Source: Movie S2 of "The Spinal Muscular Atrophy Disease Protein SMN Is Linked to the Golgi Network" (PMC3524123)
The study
The authors use immunostaining, electron microscopy, cell fractionation and live imaging in mouse motor neuron-like NSC34 cells to ask where cytoplasmic granules of SMN (Survival of Motor Neuron protein) are found and how they are transported.

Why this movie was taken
It is a control for a companion movie that pairs SMN with a trans-Golgi marker. Differentiated NSC34 (NSC34D) cells were transiently co-transfected with EGFP-SMN (green, SMN granules) and mCherry-FYVE (red, the FYVE domain of SARA, which targets the endosomal membrane). Both proteins are overexpressed; no drug or knockdown is described. It is a single-panel 3D rendering of a selected region of a neurite, with X, Y and Z axes in µm, from deconvolution microscopy at 37°C. Z-stacks (z = 6) were taken every 10 s; the printed clock runs from 0 to about 15 min. Scale bar 3 µm.

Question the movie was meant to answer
How do the green SMN signal and the red endosomal-membrane signal move, and how are they positioned relative to each other over time?

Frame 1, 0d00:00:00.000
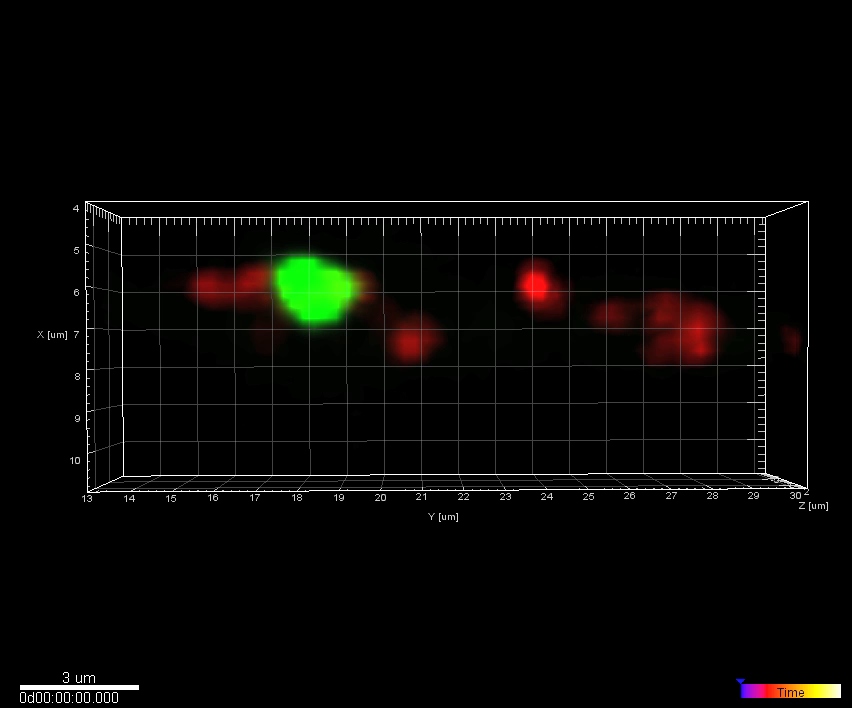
This stretch of motor neuron-like neurite holds two kinds of cargo. SMN helps assemble spliceosomal snRNPs and, in other neuronal studies, travels along neurites in granules with RNA-binding proteins and mRNAs, supporting delivery of RNA far from the cell body. Early endosomes carry internalised membrane and receptors; their PI3P lipid recruits the FYVE domain, so mCherry-FYVE reports endosomal membrane. Kinesin and dynein can move both kinds of cargo on microtubules, so sharing a neurite is not evidence of sharing a carrier. The test is whether SMN and endosomes stay together and move together over 15 minutes, as expected if SMN rides on endosomal membrane, or pass and separate.

At the start, EGFP-SMN is concentrated in one body about 2 µm across, with little diffuse signal around it. That is large for a transport granule, so it may be a cluster or a product of overexpression. The endosomes are more numerous and dispersed: some abut the SMN body on both sides, with slight overlap at one edge, while others lie several micrometres along the neurite without detectable SMN. Most endosomal membrane is therefore SMN-free, and the contact could be chance crowding or blur, especially along the optical axis. One time point cannot reveal movement.

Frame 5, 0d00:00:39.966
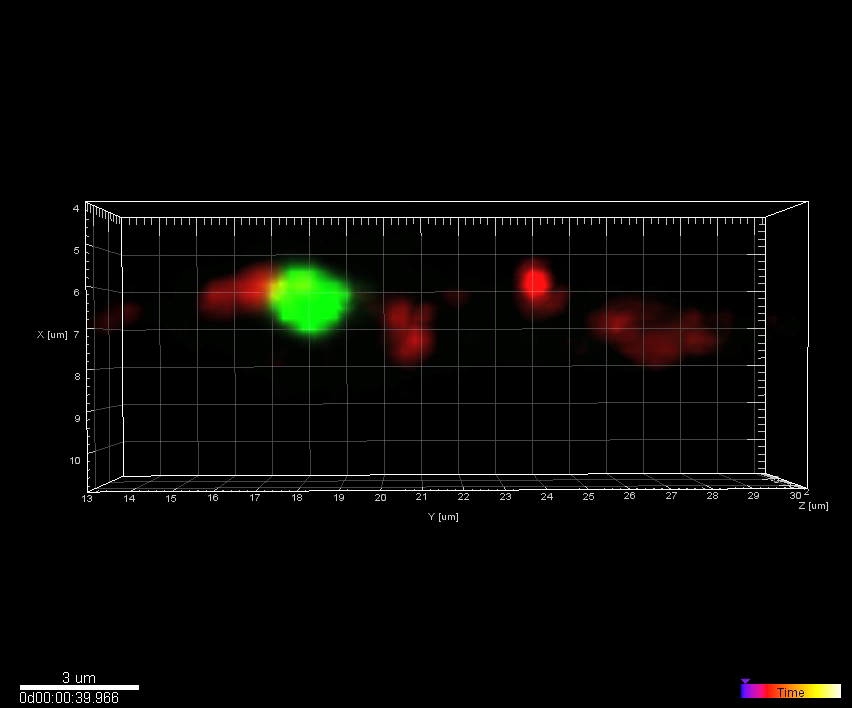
The endosomes are shifting around an SMN body that stays almost in place, so the two are not yet behaving as one cargo. The SMN body moves only a few tenths of a micrometre and keeps its size. FYVE overlap fades from one edge of the body, shows within it over successive time points, and is strongest at the opposite edge by 40 s, where the neighbouring endosomes have brightened against it. One endosome may be sliding past the body, above or below it, but a different endosome arriving at the far side would look the same.

Elsewhere, the next endosome becomes lobed and the distant cluster spreads toward the SMN body, while the brightest endosome between them hardly moves. That mix suggests short motor-driven steps, tethering, and perhaps fusion or fission, though 10 s sampling would miss fast runs. Changing contact argues against fixed attachment at either edge, but a stationary SMN body cannot yet reveal what carries it.

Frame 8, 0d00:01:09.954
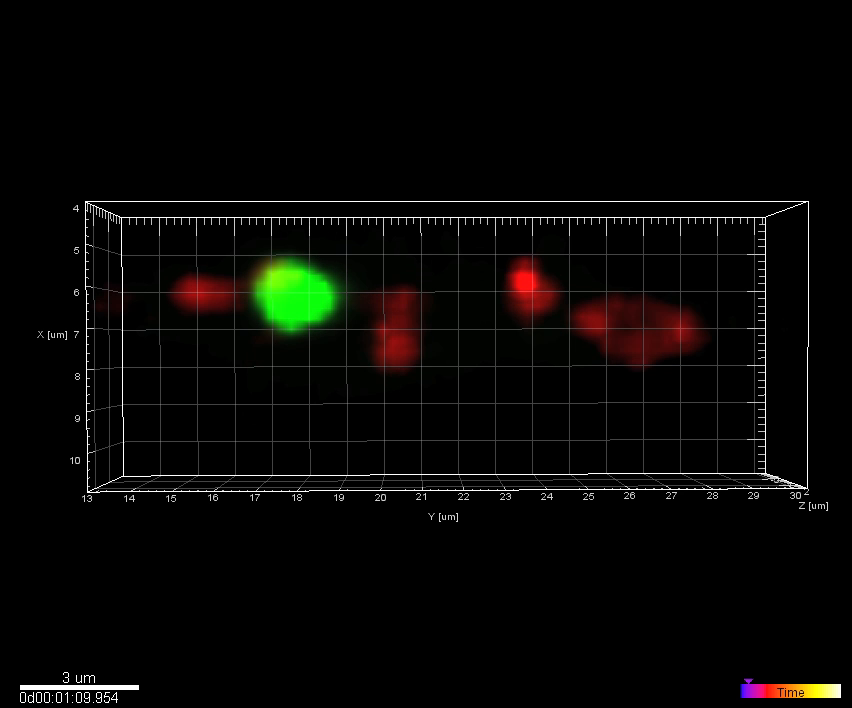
The whole stretch of neurite contents is shifting the same way, so the SMN body's displacement is not evidence of transport. The SMN body, the endosome beyond it, the brightest endosome and the distant cluster all move about 0.3 to 0.5 µm in 30 s, keeping roughly the same spacing. That probably reflects the neurite sliding or stage drift, and some of the distant cluster's earlier spread toward SMN may have the same cause.

Against that shared shift, one endosome does act independently. The endosomal membrane abutting the SMN body thins where they meet, and its outer part retreats somewhat farther than SMN moves, leaving a faint gap by 70 s. A patch of FYVE signal stays over the near edge of the SMN body. The endosome may have divided, or two overlapping endosomes may have separated; the remaining patch could be attached to SMN or merely lie above or below it. Most endosomal membrane still carries no detectable SMN.

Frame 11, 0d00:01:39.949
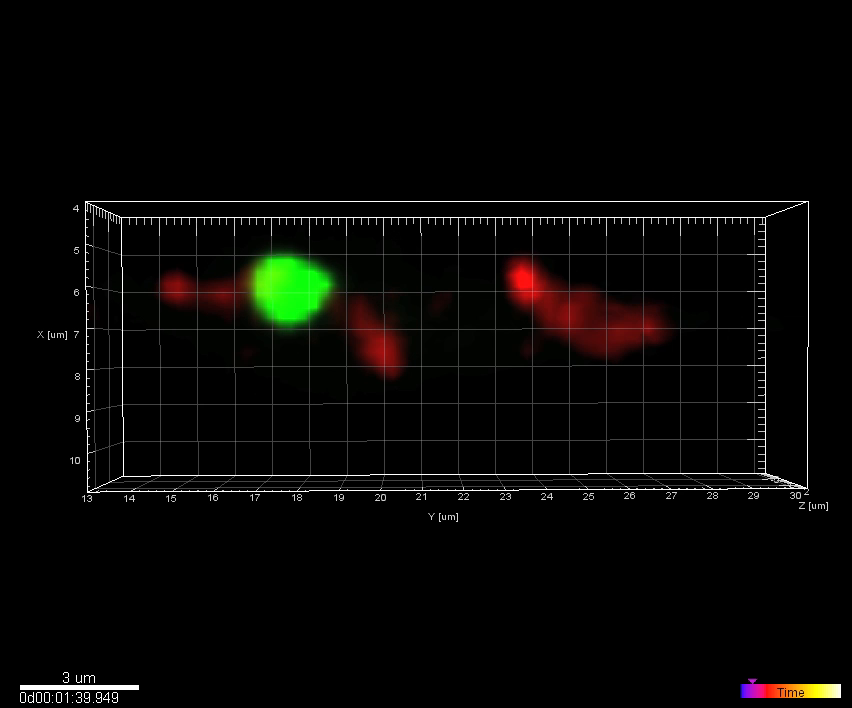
The endosomes are now reshaping and moving on their own while the SMN body stays nearly still, so the shared drift has largely stopped. The endosome on one side of SMN stretches from a compact body into a bulb with a thin tail, its outer end moving away while faint membrane reaches back to the SMN edge. That would fit a motor pulling a tubule from membrane held at its other end, though two overlapping endosomes parting would look similar. The gap seen at 70 s has refilled, so it was not a lasting separation.

On SMN's other side, the neighbouring endosome tilts and narrows, and its near end extends toward SMN. The distant cluster reaches the brightest endosome within 10 s, and its far end keeps advancing by nearly 1 µm; this could be docking, fusion or overlap in depth.

The FYVE patch over SMN weakens and spreads along its edge. SMN follows none of these movements, so contact here does not mean co-transport.

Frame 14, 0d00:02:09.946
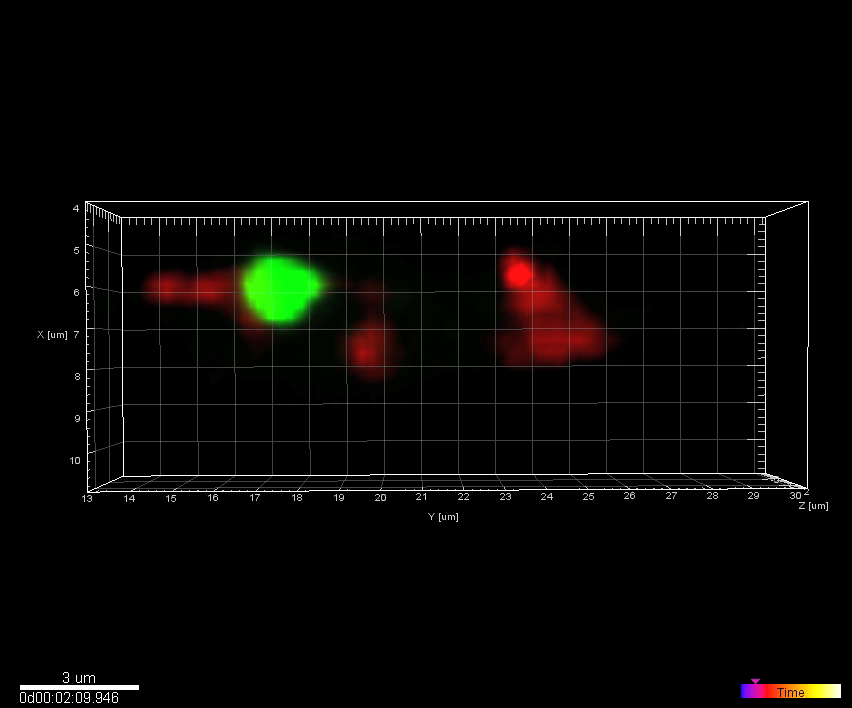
The distant endosomal membrane is travelling toward SMN and folding up against the brightest endosome, which stays nearly fixed. Its trailing end advances about 1.4 µm in 30 s, and the cluster first bends into an arc, then compacts. In the last 10 s its lower part spreads about 1 µm, reaching just past the brightest endosome. That endosome stays a distinct bright spot, so the membranes have not visibly mixed; tethering or passing at another depth fits better than full fusion, with a motor probably pulling the cluster.

The SMN body shifts only about 0.2 µm, similar to the brightest endosome, so this may be residual drift. The thin tail beside SMN thickens as the bulb extends outward, so that endosome has not pinched off. On the other side, the neighbouring endosome rounds up and loses its reach toward SMN, leaving a faint FYVE patch nearby. FYVE overlap at SMN's edge also weakens. Membrane thus gains and loses contact without carrying SMN along.

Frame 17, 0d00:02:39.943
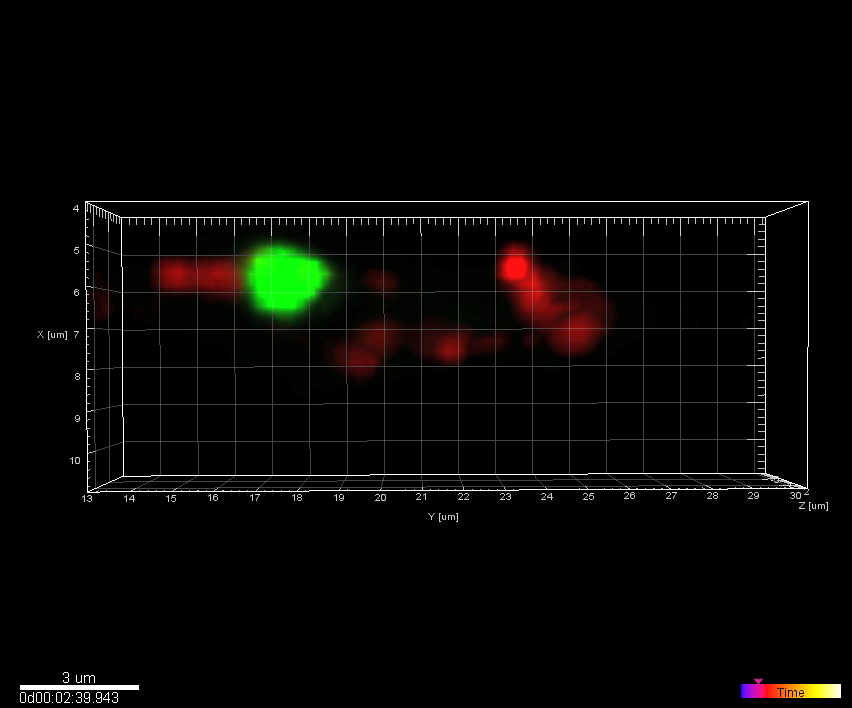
Endosomal membrane appears at two new places within 10 s while SMN stays put, so fast runs that do not carry SMN are likely. On one side, a faint FYVE spur lies against SMN's edge at 2:20. By 2:30 a strand extends from that edge past the persistent endosome, and by 2:40 only a faint trace is left near the region's boundary. That is probably a motor-driven carrier moving outward at 0.2 to 0.3 µm/s or more, though an endosome entering from outside and leaving again could look the same. FYVE overlap with SMN brightens, then fades, as it passes.

On the other side, the distant cluster loses its near-side lobe just as a new endosome with a broken trail appears about 1.5 µm closer to SMN, suggesting fission and a run within 10 s. The remaining cluster curls into a loop, and SMN's neighbour becomes two-lobed.

SMN and its abutting endosome shift together by about 0.3 µm, but the brightest endosome shares the sideways part, so this is weak evidence of co-transport.

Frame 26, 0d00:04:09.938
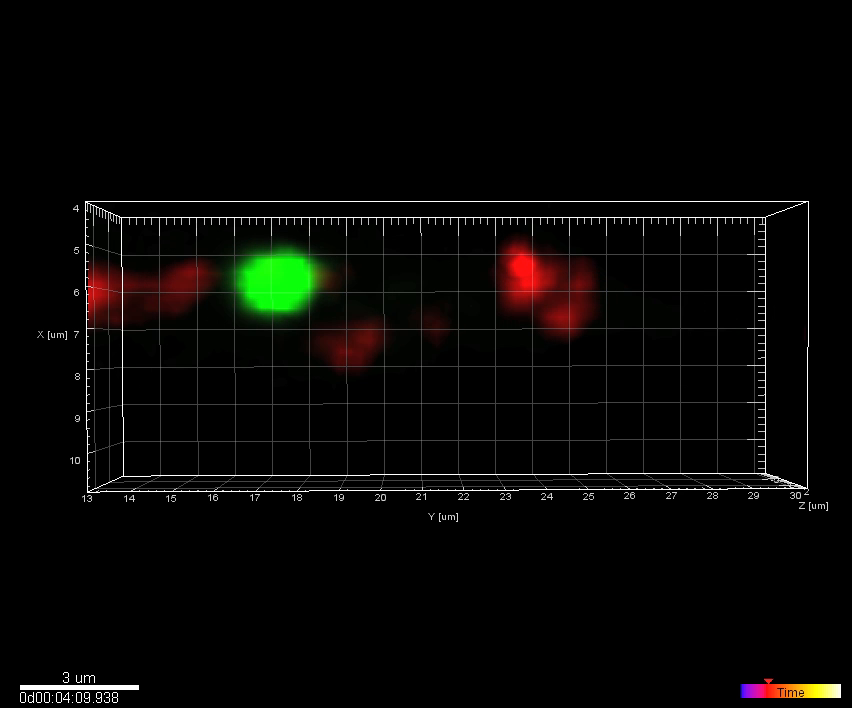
The endosome beside SMN now pulls away and leaves it behind, the strongest evidence yet that contact is temporary. A strand reappears alongside this endosome at 3:00 and shortens by 3:10, so the earlier outward "run" may have been one phase of back-and-forth movement. At 3:50 the endosome has lengthened outward into two bright lobes. By 4:00 a bright body at the region's edge stands apart from the lobe still touching SMN; the outer lobe may have split off, or a new endosome may have arrived. In the next 10 s the inner lobe stretches toward that body, opening a gap of roughly 0.6 µm from SMN; motor pulling or tethering would fit, with fusion unproven.

SMN shifts only about 0.2 µm. FYVE signal crosses it at 3:20, and a small spot shows at its far edge at 3:30 only, as if membrane were passing over or under. SMN elongates toward the endosome at 3:40, then rounds up as they part. Brief tugging is possible, but so is rearrangement of clustered granules. A faint FYVE patch remains at SMN's opposite edge.

The newly separated endosome dims by 2:50 as SMN's other neighbour brightens, consistent with delivery or with movement in depth. The looped cluster later compacts against the brightest endosome, whose outline broadens, so partial fusion is now more plausible.

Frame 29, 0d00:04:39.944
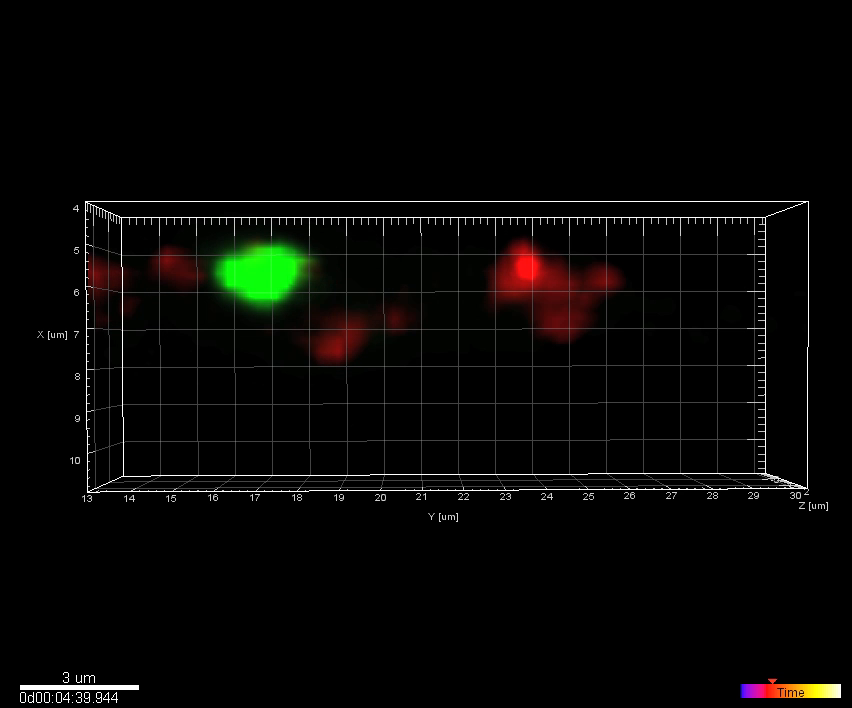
The SMN body now makes its own small move, shifting about 0.4 to 0.5 µm toward the endosome that left it while the brightest endosome holds almost still, so stage drift cannot explain it. The endosomes flanking SMN shift roughly the same way, which could mean local cytoplasmic movement, shared tethering or separate motors. SMN also becomes irregular and wider, and the faint FYVE patch at its trailing edge stays close. A small amount of endosomal membrane may therefore accompany SMN, though most does not.

The retreating endosome rounds up by 4:20 and separates from the bright newcomer, which dims sharply by 4:30 by leaving or changing depth. That argues against lasting fusion between them.

Farther along, a small endosome with a trail appears beyond the distant cluster at 4:20; 10 s later a rounded endosome abuts the cluster, about 1.5 µm closer. This fits a fast motor-driven run and docking. A faint endosome likewise approaches SMN's other neighbour by about 1 µm. Endosomes thus keep meeting one another without SMN.

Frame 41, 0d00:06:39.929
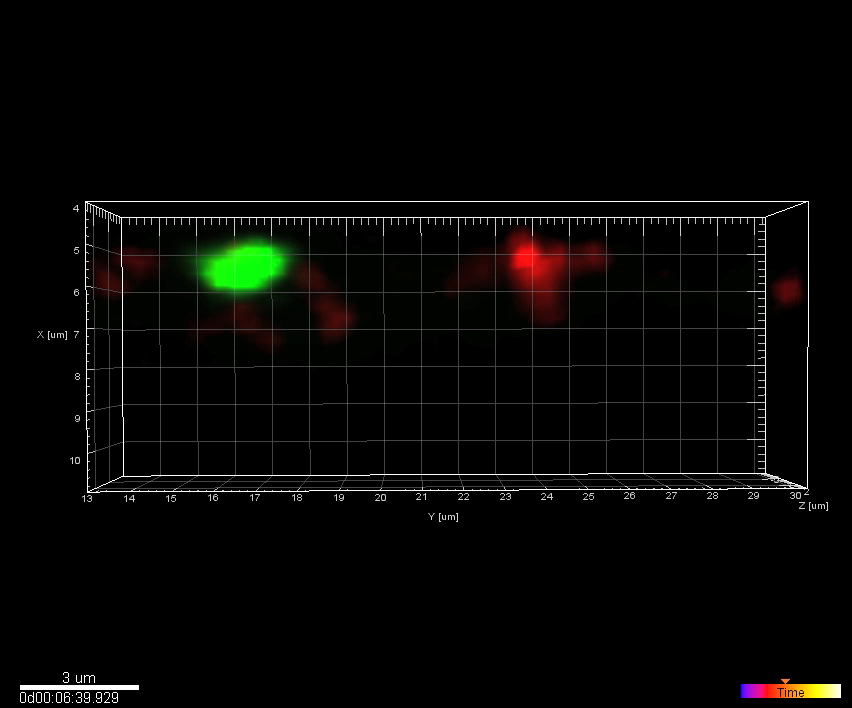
Endosomal membrane is now remodelling around the SMN body while SMN only jiggles back and forth. By 5:00 the neighbouring endosome has opened from a compact body into a chain of pieces reaching SMN's flank. FYVE signal lines that flank by 5:20, overlaps SMN's edge at 5:40 and by 6:00 lies about 2 µm farther along than at 5:20, before thinning into faint strands. This probably reflects tubulation and fission with motors pulling membrane past SMN, although separate endosomes arriving from another depth would look similar.

SMN moves about 0.3 µm back toward this membrane by 5:00, reverses by about 0.5 µm by 5:40, then creeps on in that second direction. It stays about 2 µm long but thins from roughly 1.4 to 1.1 µm across; it could be deforming, tilting or slipping partly out of the imaged depth. The endosome on its opposite side shares the initial excursion, while the brightest endosome stays put, so local cytoplasmic motion or temporary tethering is likely. That opposite endosome brightens against SMN at 6:00, stretches away at 6:20 and leaves a gap of about 1 µm by 6:40, without SMN following.

The distant cluster extends a faint arm toward SMN and another endosome enters the far end, neither carrying detectable SMN.

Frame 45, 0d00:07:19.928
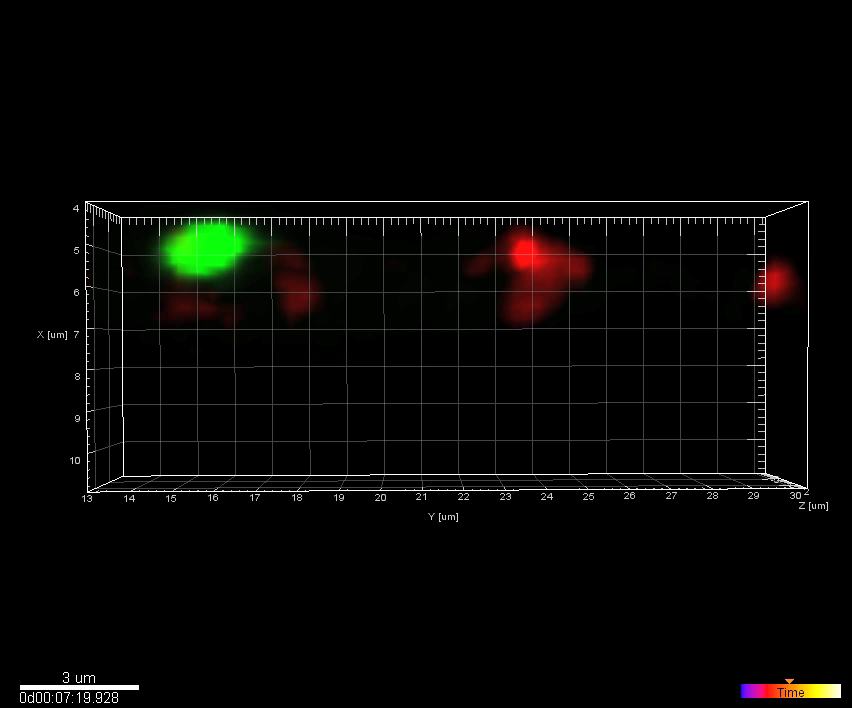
The SMN body now makes its longest sustained move, and this time nearby endosomal membrane moves with it. Over 40 s SMN shifts about 1.1 µm, roughly 0.03 µm/s, toward the endosome that left it. The membrane along its flank and the neighbour on its trailing side go nearly the same way and distance, while the brightest endosome stays put, so stage drift is ruled out. The average is slow for a motor run; local cytoplasmic flow or a shared tether to a moving structure would fit, and attachment to membrane remains possible. Gaps persist between SMN and much of the membrane, so they need not be one carrier.

FYVE signal overlaps SMN's leading edge at 6:50, then largely vanishes by 7:00 while SMN keeps moving, so that patch is unlikely to be towing it. The departed endosome has nearly faded from the region by 7:20.

The distant cluster's arm briefly gathers into a spot, then shortens, and the far-end endosome stretches and rounds up, still without detectable SMN.

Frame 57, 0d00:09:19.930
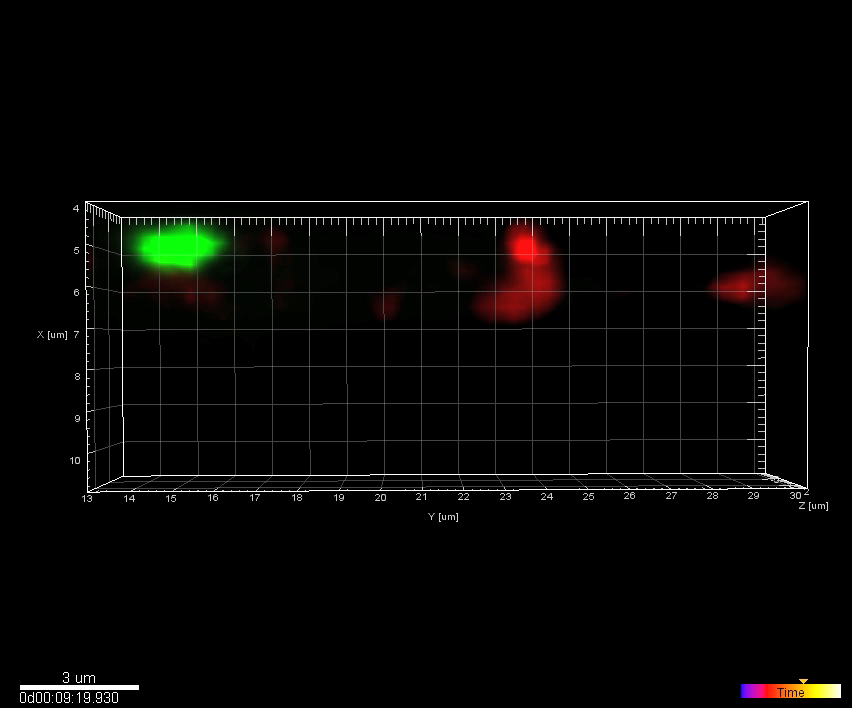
The SMN body keeps creeping in the same direction but much more slowly, about 0.7 µm over two minutes, so its earlier move was a burst rather than a steady run. It stays about 2 µm long but grows thinner, from roughly 1.3 to 1.0 µm across. Rearranging granules or constraint by the surroundings could do this, but so could tilting or sliding partly out of the imaged depth, so it need not be a real change in shape. The flank membrane shifts the same way by roughly 0.5 µm and closes its gap with SMN by 9:00. Continued loose association or shared cytoplasmic motion is plausible, but little FYVE signal lies within SMN. The trailing neighbour also shifts that way while fading, and faint membrane appears beyond SMN around 8:30 to 8:40, then weakens.

The distant cluster meanwhile reaches toward SMN by 8:00. Two small fragments lie clear of it at 8:20 and are seen as one spot by 8:30, which ends about 1 µm farther toward SMN by 9:20 after a pause. Fission followed by intermittent motor transport fits best. The brightest endosome holds its place, and the far-end endosome stretches inward by about 1 µm, so this membrane traffic proceeds without detectable SMN.

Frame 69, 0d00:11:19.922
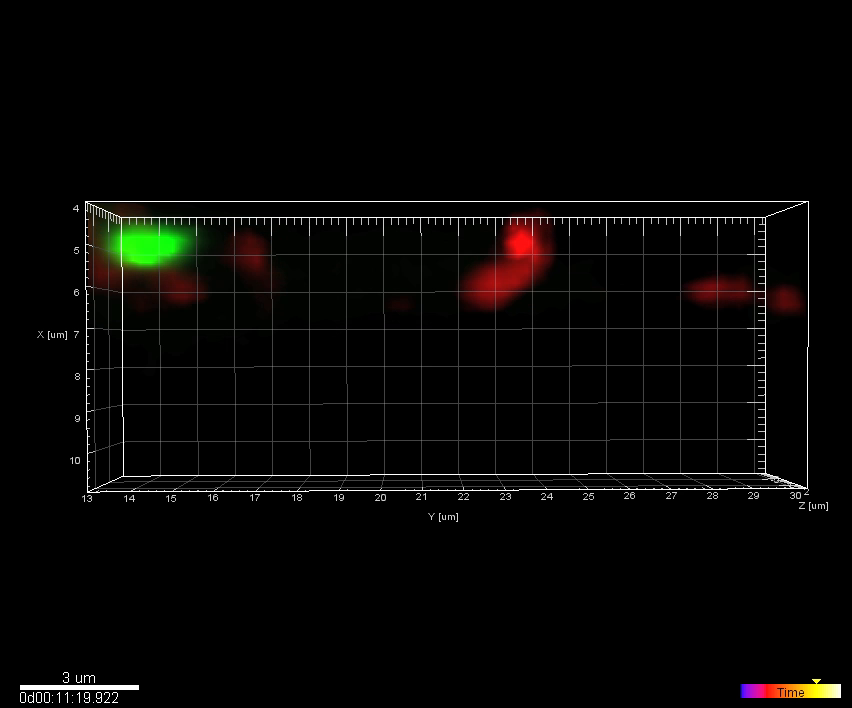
The SMN body makes another short burst, just after endosomal membrane reaches its leading side. It moves only about 0.3 µm until 11:00, then shifts about 0.4 to 0.5 µm in 20 s, again toward the side where the earlier endosome left. A bright FYVE-positive endosome appears at the region's edge there by 10:20. At 11:00 its membrane has spread along SMN's leading side and overlaps about a third of SMN in projection; 10 s later little overlap remains as SMN advances. The timing would fit a brief tow, but the flank membrane and trailing neighbour shift the same way while the brightest endosome holds nearly still, so local cytoplasmic motion or a shared tether fits equally well. The newcomer also carries EGFP-SMN signal at the boundary at 10:40, possibly a second granule on or near it, though overlap in depth could produce this.

The flank membrane stretches into a strand by 10:40, then regathers beside SMN, so this association is looser than fixed attachment but longer-lived than the other contacts. The far-end endosome lies beside a second piece by 11:20, from fission or a new arrival, without detectable SMN.

